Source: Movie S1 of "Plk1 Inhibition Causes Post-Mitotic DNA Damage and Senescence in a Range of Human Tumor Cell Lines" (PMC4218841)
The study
The authors block Plk1, a kinase with roles throughout mitosis, in several human cancer cell lines using small-molecule inhibitors or siRNA, and examine what this does to cell division, DNA integrity and the later fate of the cells.

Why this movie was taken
It is the control for a matching movie of the same line treated with a Plk1 inhibitor (BI 2536, 10 nM). The cells are HCT116, a human colon cancer line, in culture without inhibitor; the caption says untreated, the main text says vehicle control. Single panel, real-time phase-contrast microscopy, grey scale, no fluorescent marker. 481 frames over 5 days, which works out at about 15 min per frame. The printed clock starts at 00:00 and ends at 005:00:00, read as days:hours:minutes, since the caption says 5 days. No scale bar is seen in the frames supplied, and magnification is not stated.

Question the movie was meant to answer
How do HCT116 cells without Plk1 inhibitor behave over five days, in division, shape, number and survival, as a baseline for comparison with treated cells?

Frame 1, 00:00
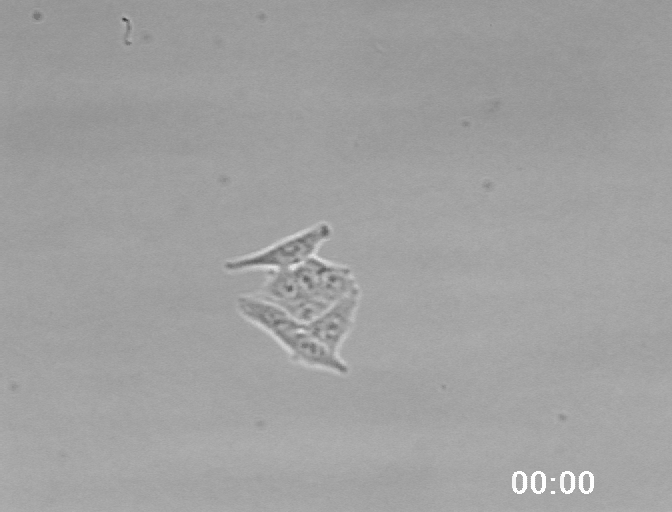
HCT116 cells are colon carcinoma cells that keep an epithelial habit: they grip the substrate through integrin adhesions, hold their neighbours through cadherin junctions, and grow as islands that enlarge mainly by division. In work on cycling human cells, Plk1 activity rises in G2 and helps drive mitotic entry, centrosome maturation, bipolar spindle assembly, chromosome attachment and cytokinesis. An adherent cell normally rounds up as cortical actomyosin tension rises, divides within about an hour, and its daughters flatten again. Blocking Plk1 typically stalls cells at the rounded stage, so this inhibitor-free culture should show how often these cells round, how quickly they finish, and how many descendants survive.

At the start, a single island of eight cells sits on otherwise empty substrate, perhaps a small clone or a few cells that settled together. All appear to be in interphase: they are flat, and several show nuclei with dark nucleoli, which disassemble in mitosis; no cell is rounded and phase-bright, and none is blebbing or fragmented. The central cells are broad and closely apposed, while those at the margin stretch into tapered points, probably through protrusion and adhesion at their free ends. With so much open space, crowding should not yet limit proliferation.

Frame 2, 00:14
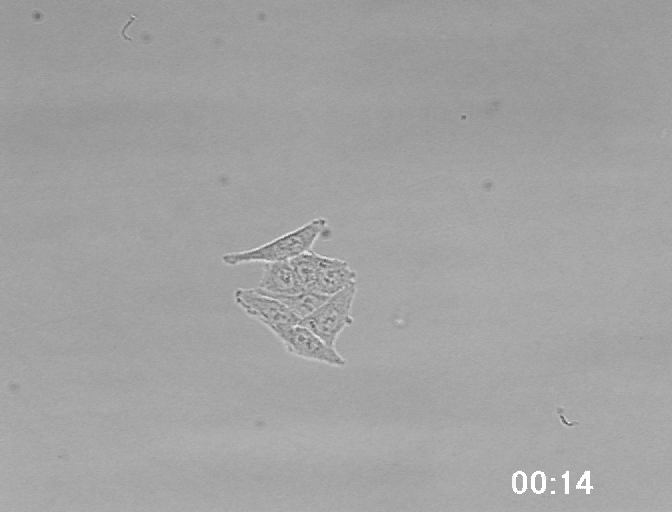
The island stays in interphase over this quarter hour. None of its eight cells has rounded up or divided, which is unsurprising because mitosis takes up only a small part of a cycle that, in cultured HCT116, usually lasts most of a day. Sharper focus accounts for most of the apparent change, and it now resolves the borders between neighbours.

The cells fit together along straight, closely apposed borders, consistent with intact cell–cell junctions. The long strip along the lower edge proves to be two cells meeting end to end. The marginal cells keep their tapered ends, so their substrate adhesions are probably holding. The small knobs on their free edges could be ruffles or minor blebs; nothing suggests the widespread blebbing of a dying cell.

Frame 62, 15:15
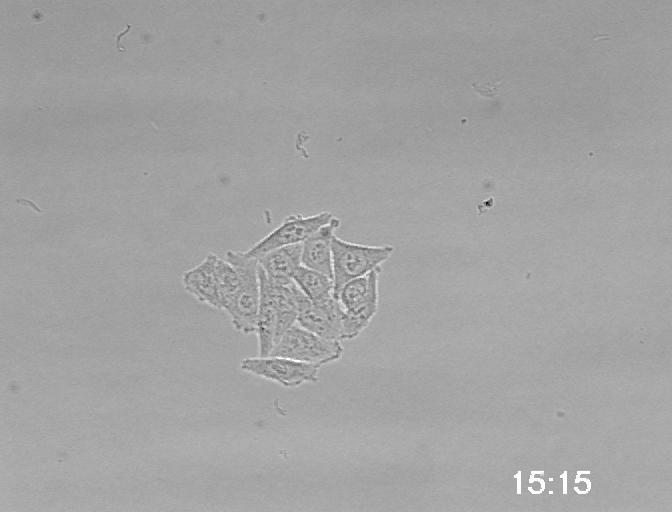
The island has gone through a wave of mitosis, growing from eight cells to fifteen: seven founders divide and one never rounds. All eight are flat until 06:00. Six round between 06:15 and 08:45, and a seventh follows at 11:45. Each goes from sphere to cleaved pair in about 30–45 minutes, which fits working spindles and prompt cytokinesis, as expected with Plk1 uninhibited. The bottom marginal cell is a sphere at 08:45, a pair by 09:15, and two flattening cells by 10:30. Respreading is slower and less uniform than cleavage: daughters left perched on neighbours stay rounded for hours, the last until about 15:00. No cell has visibly died.

The exception is the flat cell at the upper right margin, which only spreads, so it is either late in its cycle or not cycling. The close timing of most of the others favours a small clone; in lineages of other human cancer cells, relatives as distant as second cousins have correlated cycle lengths [PMC7018508]. As daughters respread, probably by rebuilding integrin adhesions and cell–cell contacts, they close the gap that had opened inside the island.

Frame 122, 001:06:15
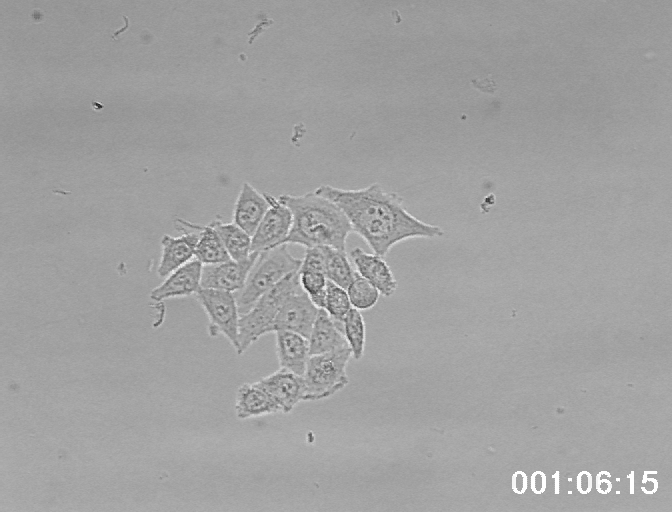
The island has passed through a second round of mitosis, going from fifteen cells to roughly twenty-five. All are flat at 20:15; the first marginal cell rounds at 20:30 and is a pair by 21:00. The two lowest cells divide late, rounding together by 001:01:30 and cleaving by 02:00. They are the daughters of the bottom founder, which cleaved at 09:15, so their cycle took about 16–17 hours and the sisters kept in step. A sphere remains on the free edge, probably in mitosis, so other relatives are drifting out of phase.

Two neighbouring cells do not divide. One is the founder at the upper margin, which has not rounded since the start; the other was born at about 08:00 from the top marginal founder, and its sister divided at 21:00. Both keep spreading and have large nuclei with prominent nucleoli, so growth continues without mitosis, in a long interphase or with extra DNA.

Rounding opened gaps, which respreading daughters have partly closed, leaving a looser, more lobed island. The rough, bright cells seen from 23:45 are newborn daughters perched on neighbours, and they flatten by about 03:00. The compact dark cell inside is another slow-spreading daughter, from a division at about 04:15–04:30. No death is visible.

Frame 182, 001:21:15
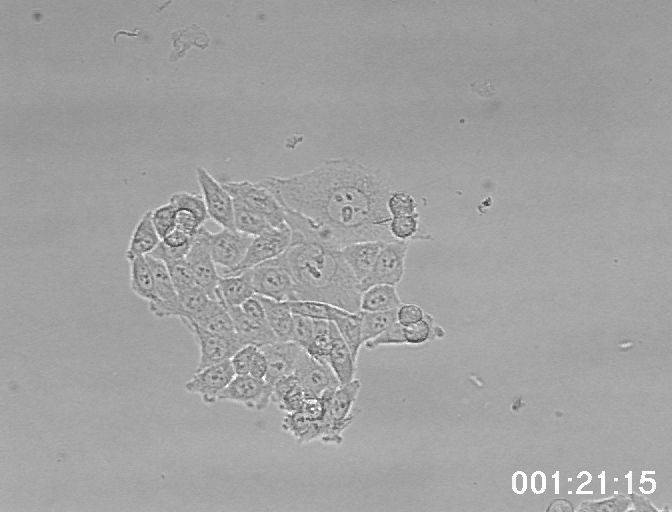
The island has gone through a third round of mitosis, growing from about twenty-five to roughly forty-five cells. Rounding begins with one upper marginal sphere at 001:11:15, cleaved by 11:45, is densest between about 14:00 and 17:00, and continues now. The waves start about 14–15 hours apart, but each lasts longer, as expected when small differences in cycle length accumulate between relatives. Tension during rounding reopened gaps that respreading daughters have largely closed.

The two undivided large cells stay flat while their cytoplasm and nuclei enlarge; the upper one changes from tapered to fan-shaped after about 18:00. Growth without division suggests cell-cycle arrest or extra DNA, perhaps through p53–p21, since HCT116 has wild-type p53. The rounded pair beside the upper giant are daughters of a cell that divided there at about 12:45. They lie on top of the giant and are still round more than eight hours later, so contact with its surface rather than open substrate may be delaying their spreading.

The rough, bright cells at the lower margin are daughters too: two spheres there at 19:15 are bright pairs by 20:15, now roughening as they begin to spread. No cell has clearly died.

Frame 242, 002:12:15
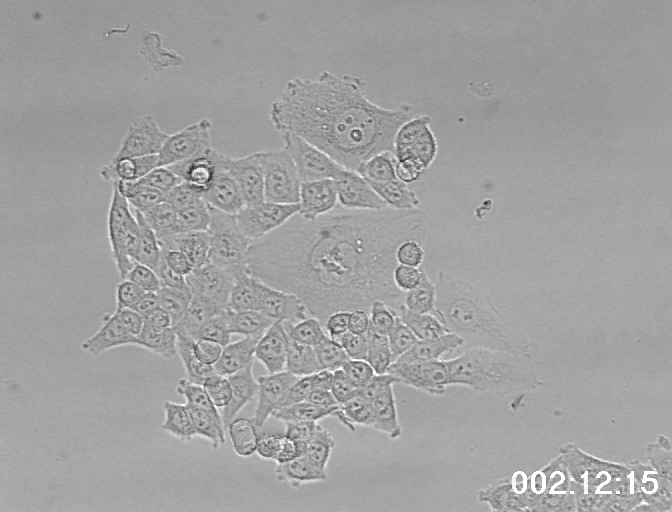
The island has gone through a fourth round of mitosis, growing from about forty-five to roughly seventy-five to eighty cells. Smooth spheres become common by 002:04:45, and spheres and fresh pairs are still scattered through the island now, so the wave is lengthening as relatives drift out of phase. Continued proliferation shows no sign of crowding limits, and a neighbouring island is also expanding into view.

The daughters at the lower margin had flattened by 001:23:45. A cluster of bright, raised cells from about 002:00:15 to 07:15 is not dying either: it holds loosely attached daughters, and as the wave passes its members divide again, appearing as fresh pairs by 07:15–08:15. One bright cell in the upper island remains ambiguous.

The persistent pair beside the upper giant also proves to be alive and cycling. Still round and barely attached, one sister becomes a full sphere at 02:45 and cleaves by 03:15, and the other follows at 05:15–06:00, about 14–17 hours after their own birth. So in these cells full respreading is not required for the next division.

The two giants still do not divide. The upper one has moved outward as smaller cells filled the space between them, while the inner one has spread further, consistent with arrest without loss of growth or adhesion.

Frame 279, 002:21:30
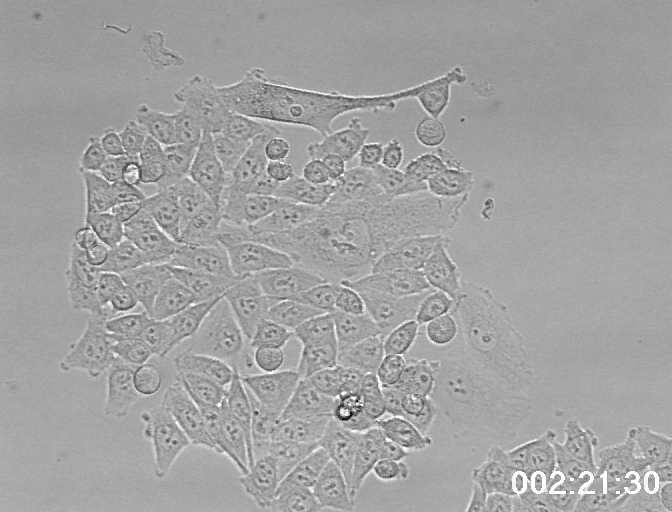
The island has finished its fourth round of mitosis and begun a fifth, growing from about 75–80 to roughly 100 cells. Few cells are round between 002:15:15 and 002:17:00. Spheres then appear beside the inner giant by 18:30 and are gone by 20:00, and spheres and small pairs are now widespread. This lull, and the roughly 14-hour spacing from the start of the last round, mean the clone retains synchrony.

The first convincing candidate for death is in the lower island. At 14:15 it is one of two rounded cells whose nuclei are still visible; by 14:45 it is a shrunken, dark, granular body, and it never respreads, suggesting apoptosis begun in interphase rather than from a mitotic sphere. Beside it, another cell is a smooth sphere at 14:45 and has divided by 16:15, so the loss is isolated. The bright cell in the upper island spreads by about 15:15 and was therefore alive.

Neither giant divides. The upper one has changed from a fan to a long spindle, drawn toward a marginal cell, probably by adhesion and contraction, while smaller cells crowd the inner one. Two broad, thin cells at the right margin also stay flat, so slow or arrested cycling may not be limited to the giants.

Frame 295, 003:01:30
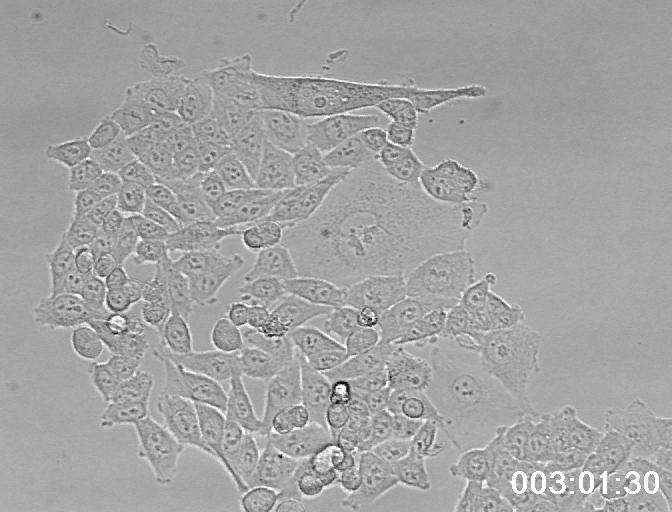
The fifth round of mitosis has swept through the island, taking it from about 100 to perhaps 120–130 cells. One lower-island cell is still oval at 003:00:15, a sphere at 00:45 and a pair by 01:15, so rounding and cleavage take under about an hour, as expected with working spindles. Upper-left daughters have mostly respread into a tight sheet, while cells lower down are still dividing and gaps remain between them.

A bright, clumped pair at 002:23:30 had flattened by 003:00:45, so brightness alone does not mean death. The first dying cell instead condenses into a compact body and never respreads, strengthening the case for apoptosis. A second small cell right of centre darkens by 002:21:45, turns granular by 22:15 and stays shrunken. A third death starts near the centre: a flat cell with a visible nucleus at 23:30 contracts into a dark, angular remnant by 003:00:00 and is coarsely granular by 01:15, without passing through a sphere. Apoptosis directly from interphase would fit, while a neighbour touching it divides normally.

Neither giant rounds. The upper one stays attached while its marginal partner divides; the inner one spreads rounder as its neighbours rearrange.

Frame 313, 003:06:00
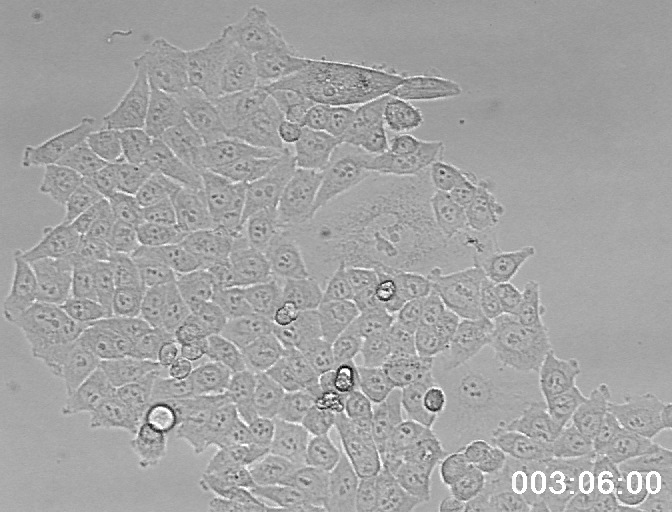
The island is completing its fifth round of mitosis, with perhaps 140–150 cells in view. Most late dividers still work quickly: near the lower-left margin a cell rounds at 003:03:30, shows a line like a metaphase plate at 03:45 and is a pair by 04:00. Two cells on the margin itself are slower. One rounds by 02:15 and cleaves only at 04:45, and its neighbour, round since 03:45, is still a bright undivided sphere, so mitosis can be delayed without any inhibitor. The rough cells at the right margin flatten, so their blebbing was part of division and respreading. As daughters spread and probably rebuild junctions, they close nearly all the internal gaps, and the island now meets its neighbour.

Death is still limited. The earlier bodies stay condensed, including the central one that began as a flat cell. Beside the lower body, a small rounded cell that had lain there for about three hours without respreading turns granular by 03:45 and then breaks into a cluster, consistent with apoptosis. It had the size of a daughter, so death may have followed mitosis, though its birth was not clearly seen.

Neither giant rounds; the upper one shortens, while neighbours hem in the inner one.

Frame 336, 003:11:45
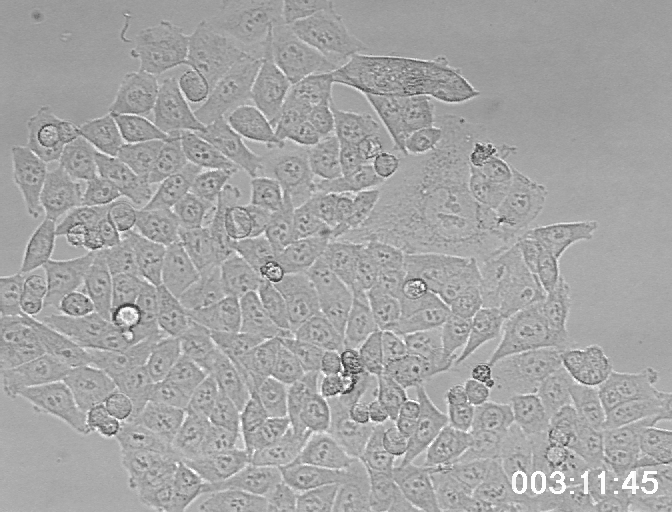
The island goes through a short lull and then enters a sixth round of mitosis, with perhaps 160–180 cells now in view and the edges growing out of frame. Few cells are round between 07:00 and 09:45; by 11:45 spheres and small pairs are widespread, about 14 hours after the fifth wave began. Division still looks quick: a sphere beside the inner giant at 08:00 is a pair by 08:30 and respreading by 09:45. The delayed lower-left marginal cell, round since 03:45, appears to cleave at last at about 07:30–07:45, and the cells there have flattened by 11:15, so a long mitosis can still end in living daughters.

One left-side cell behaves differently. It is drawn in by 08:30 with nucleoli still visible, becomes a sphere without them by 10:30, and blisters at 11:00 instead of cleaving, so it may be failing in mitosis or dying.

Death continues alongside growth. A smooth, dark cell turns granular by 06:30 and then clumps. Above the inner giant, a flat cell contracts by 10:45 and fragments by 11:45, consistent with apoptosis without a preceding mitotic sphere. Earlier bodies have not respread.

Neither giant rounds; the inner one extends into open space, so its adhesion and motility probably persist.

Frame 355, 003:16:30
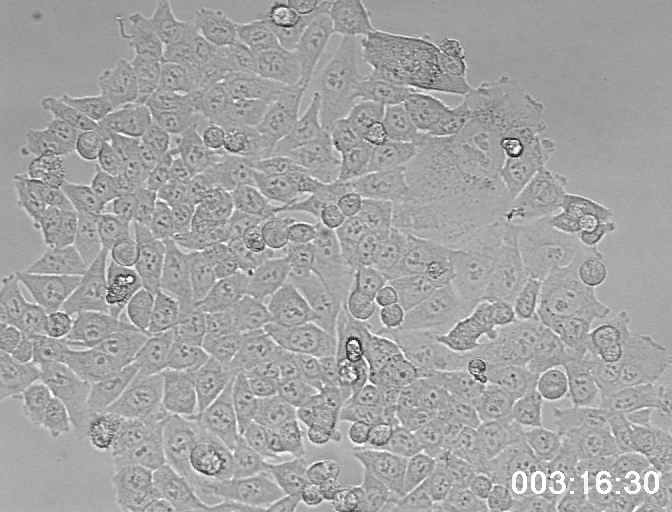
The sixth round of mitosis sweeps through the island, bringing it to perhaps 200 or more cells in view. Upper-left relatives round together between 12:30 and 14:00, pulling gaps open, then respread by 15:45 into a tight sheet of smaller cells. Cells lower down and to the right are still dividing. Division remains quick: near the centre, a sphere at 13:15 is a pair by 14:00.

The blistering left-side cell dies: it briefly roughens and flattens by 13:00, is round again by 14:00 without having cleaved, condenses by 14:30 and is a granular cluster by 15:30. Apoptosis after a faulty mitosis would fit. On the inner giant's other side, a cell darkens into an angular remnant by 13:30, is granular by 14:15 and compact by 16:30, another probable apoptosis with no mitotic sphere before it. The fragmented cell above the inner giant has condensed, supporting the same reading. At the lower-left margin, a cell rough since 12:30 has not respread, making it a further candidate.

The inner giant stays flat. The upper one shortens into a block, with small blebbed bodies at its outer end that could be neighbours, retracting edge or shed fragments.

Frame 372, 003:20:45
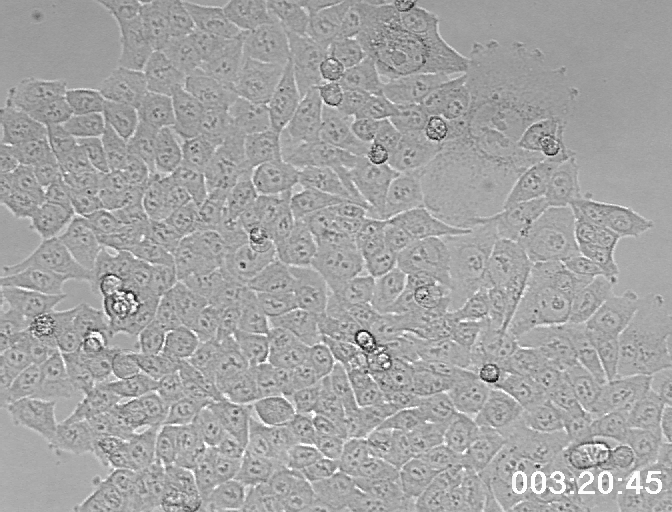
The sixth round of mitosis is nearly over, leaving an almost continuous sheet of perhaps 250 smaller cells in view. Late dividers stay quick: a central pair at 18:00 is rough at 18:30 and flat by 19:15, and at lower right a cell that rounds at about 18:30 has cleaved by 20:00, leaving two bright, closely packed daughters. Respreading daughters, probably rebuilding adhesions, close the large lower gap by 20:00.

Losses are becoming clearer. Beside the inner giant, a flat cell contracts into a dark triangle by 18:30, then becomes a granular ball, consistent with apoptosis without a mitotic sphere. Near the left-side corpse a second compact body turns granular, while bright rounded cells beside it could still be slow-spreading daughters. A freshly divided pair near the upper giant is granular, either blebbing or dying. The rough lower-left cell flattens by 20:30 and leaves no corpse, so it was probably a daughter that took about eight hours to respread.

The upper giant reflattens undivided, with a large nucleus. The compact body stays distinct, so it is not retracting edge. The inner giant shows one very large nuclear outline enclosing several irregular nucleoli, which favours extra DNA without proving it.

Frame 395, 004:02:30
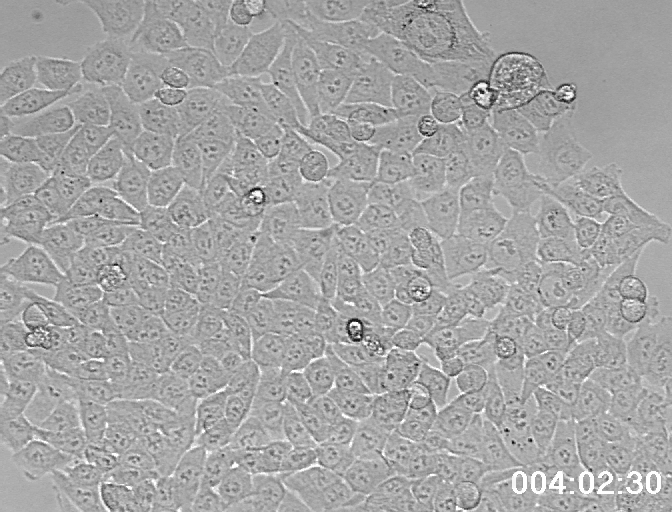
The inner giant, flat and undivided until now, loses its grip on the substrate. Smaller cells move in as its sheet recedes from 22:45, and then the cell collapses quickly: still spread at 004:00:15, it has shrunk by 00:45 to a narrow body trailing beaded retraction fibres, is a granular mass by 01:15 and a large, tethered sphere from about 01:45. Adhesion loss with cortical contraction would fit, either from delayed entry into mitosis by a polyploid cell or from detachment before death. The coarse interior leans toward detachment, but the smooth, unfragmented outline leaves both open. The upper giant stays flat.

Around it, perhaps 280–300 cells keep dividing. Rounding never clearly pauses, so synchrony is fading even as a seventh round begins. Spindle function looks intact: a sphere below the inner giant, absent at 21:45, is round at 22:45 and already respreading at 23:30. A gap right of centre largely closes by 02:30.

One suspicion weakens: the granular pair near the upper giant leaves no corpse, so it probably completed division. The bright daughters at lower right flatten by 22:30. Several older condensed bodies persist, consistent with apoptosis.

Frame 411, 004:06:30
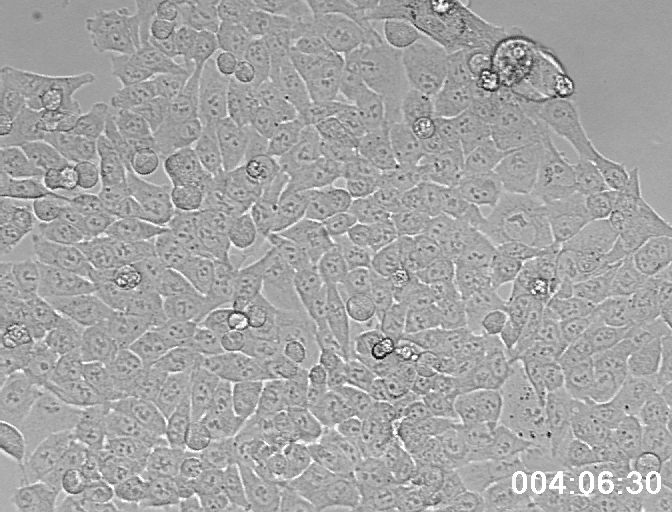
The inner giant is probably dying rather than dividing: it never cleaves, and from about 04:30 its granular contents draw together until, by 06:30, they are clumped at one side of a swollen, clear blister. Membrane lifting away from collapsed cytoplasm suggests failing cortical support or volume control, perhaps late in apoptosis or in necrosis. That strengthens the detachment-before-death reading over delayed mitosis. The upper giant narrows and darkens while still attached, so it may be starting a similar retraction.

Ordinary cells carry on with the seventh round, and spheres and pairs are common toward the upper left. Below centre, a sphere at 02:30 is a pair by 03:15 and a ruffled, respreading pair by 03:45. Gaps opened nearby by rounding largely close by 06:30.

Deaths remain scattered. A round, granular cell on the right clumps by 04:30 and stays condensed, consistent with apoptosis, while a bright body near the centre shrinks, perhaps by fragmenting or being engulfed by neighbours.

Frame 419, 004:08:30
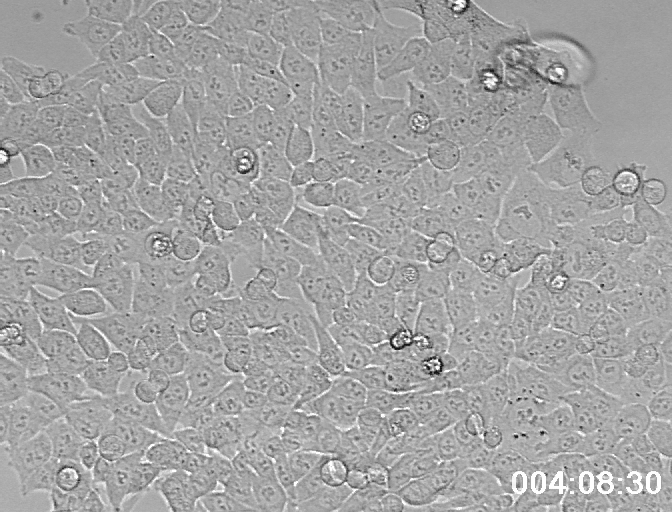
The seventh round of mitosis is near its height, with spheres and pairs throughout a sheet of perhaps 320 or more cells. Division remains quick: a sphere below centre at 06:30 is pinching in two by 06:45, with daughters already spreading by 07:15, while an oval neighbour at 07:15 is a sphere by 07:30 and a pair by 07:45. Several marginal cells on the right round up together by 08:30, opening the free edge. A line like a metaphase plate crosses a sphere near the lower margin, consistent with chromosome alignment.

One rounded cell beside the older central corpses fails instead: it stays spherical from 06:45 to 07:45, then condenses into a dark granular body by 08:15. This is the clearest case yet of death straight from the rounded state, probably apoptosis during or just after mitosis.

The inner giant's blister swings outward by 08:15 and blurs by 08:30, so the remnant is lifting out of focus or rupturing, which supports death. The upper giant stays attached and looks less dark, weakening my suggestion that it was following.

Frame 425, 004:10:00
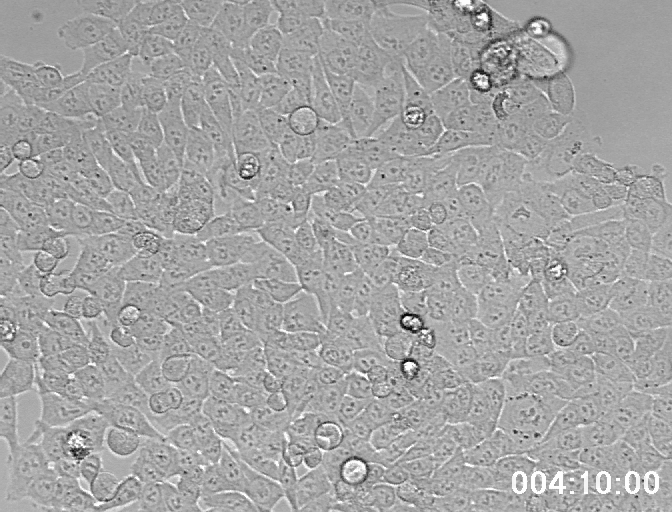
The seventh round of mitosis is still filling the sheet, now perhaps 330–350 cells, but daughters on the right margin have finished. Their spheres become small pairs by 09:15 and lie low along the free edge by 10:00, probably as adhesions re-form. Below centre, two cells round at 09:30 are pairs by 10:00, so cleavage stays prompt.

Not every mitosis is so quick. The bright lower-margin sphere has been round since about 07:15 and still has not cleaved, so it may be delayed or failing. Just above it a second cell, flat at 08:30, has rounded by about 09:00 and now shows a clear plate-like line, so chromosome alignment probably precedes an anaphase that has not yet come. Near the lower-left margin, one of the rounded cells turns rough by 09:15 and collapses into a granular clump, consistent with another death from the rounded state. The recently condensed central cell shrinks further, supporting apoptosis.

The inner giant's blister did not rupture: it returns to focus and swings around its tethered, clumped contents, without cleaving. The upper giant again looks dark and narrow, so retraction remains possible.

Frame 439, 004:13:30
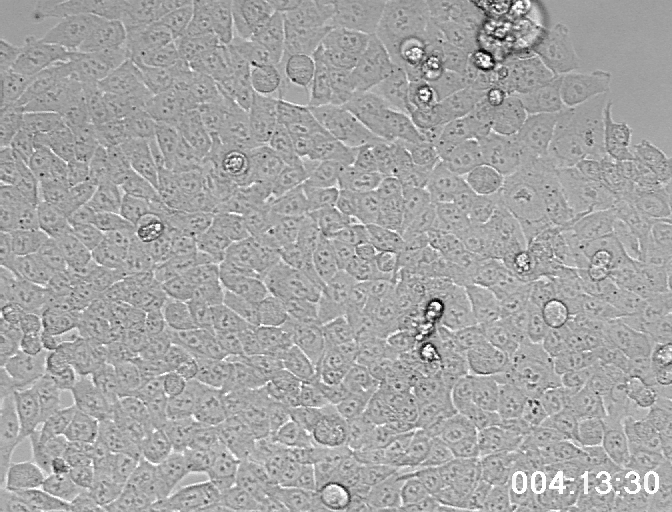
The seventh round of mitosis is winding down, and respreading daughters have closed most gaps in a sheet of perhaps 350–380 cells. Ordinary divisions remain quick: below centre, a sphere at 11:15 is a rough pair by 11:45 and nearly flat by 12:15.

Two lower-margin cells behave differently. The one with the clear plate-like line stays round until about 12:30, roughly three and a half hours in all, turns lobed by 12:45–13:00, and by 13:30 seems to be settling as one low, granular cell. Mitotic slippage or failed cytokinesis would fit and would leave extra DNA, though overlapping daughters are possible. The bright sphere beside it, round since about 07:15, is still undivided after more than six hours, so it is clearly delayed.

Death now forms local clusters. Two more granular bodies appear near the inner giant, one probably from a cell that was round at 12:15. The lower-left clump shrinks, consistent with apoptosis, while a rough left-side cell never respreads and now looks coarsely clumped. The inner giant's remnant stays tethered and uncleaved.

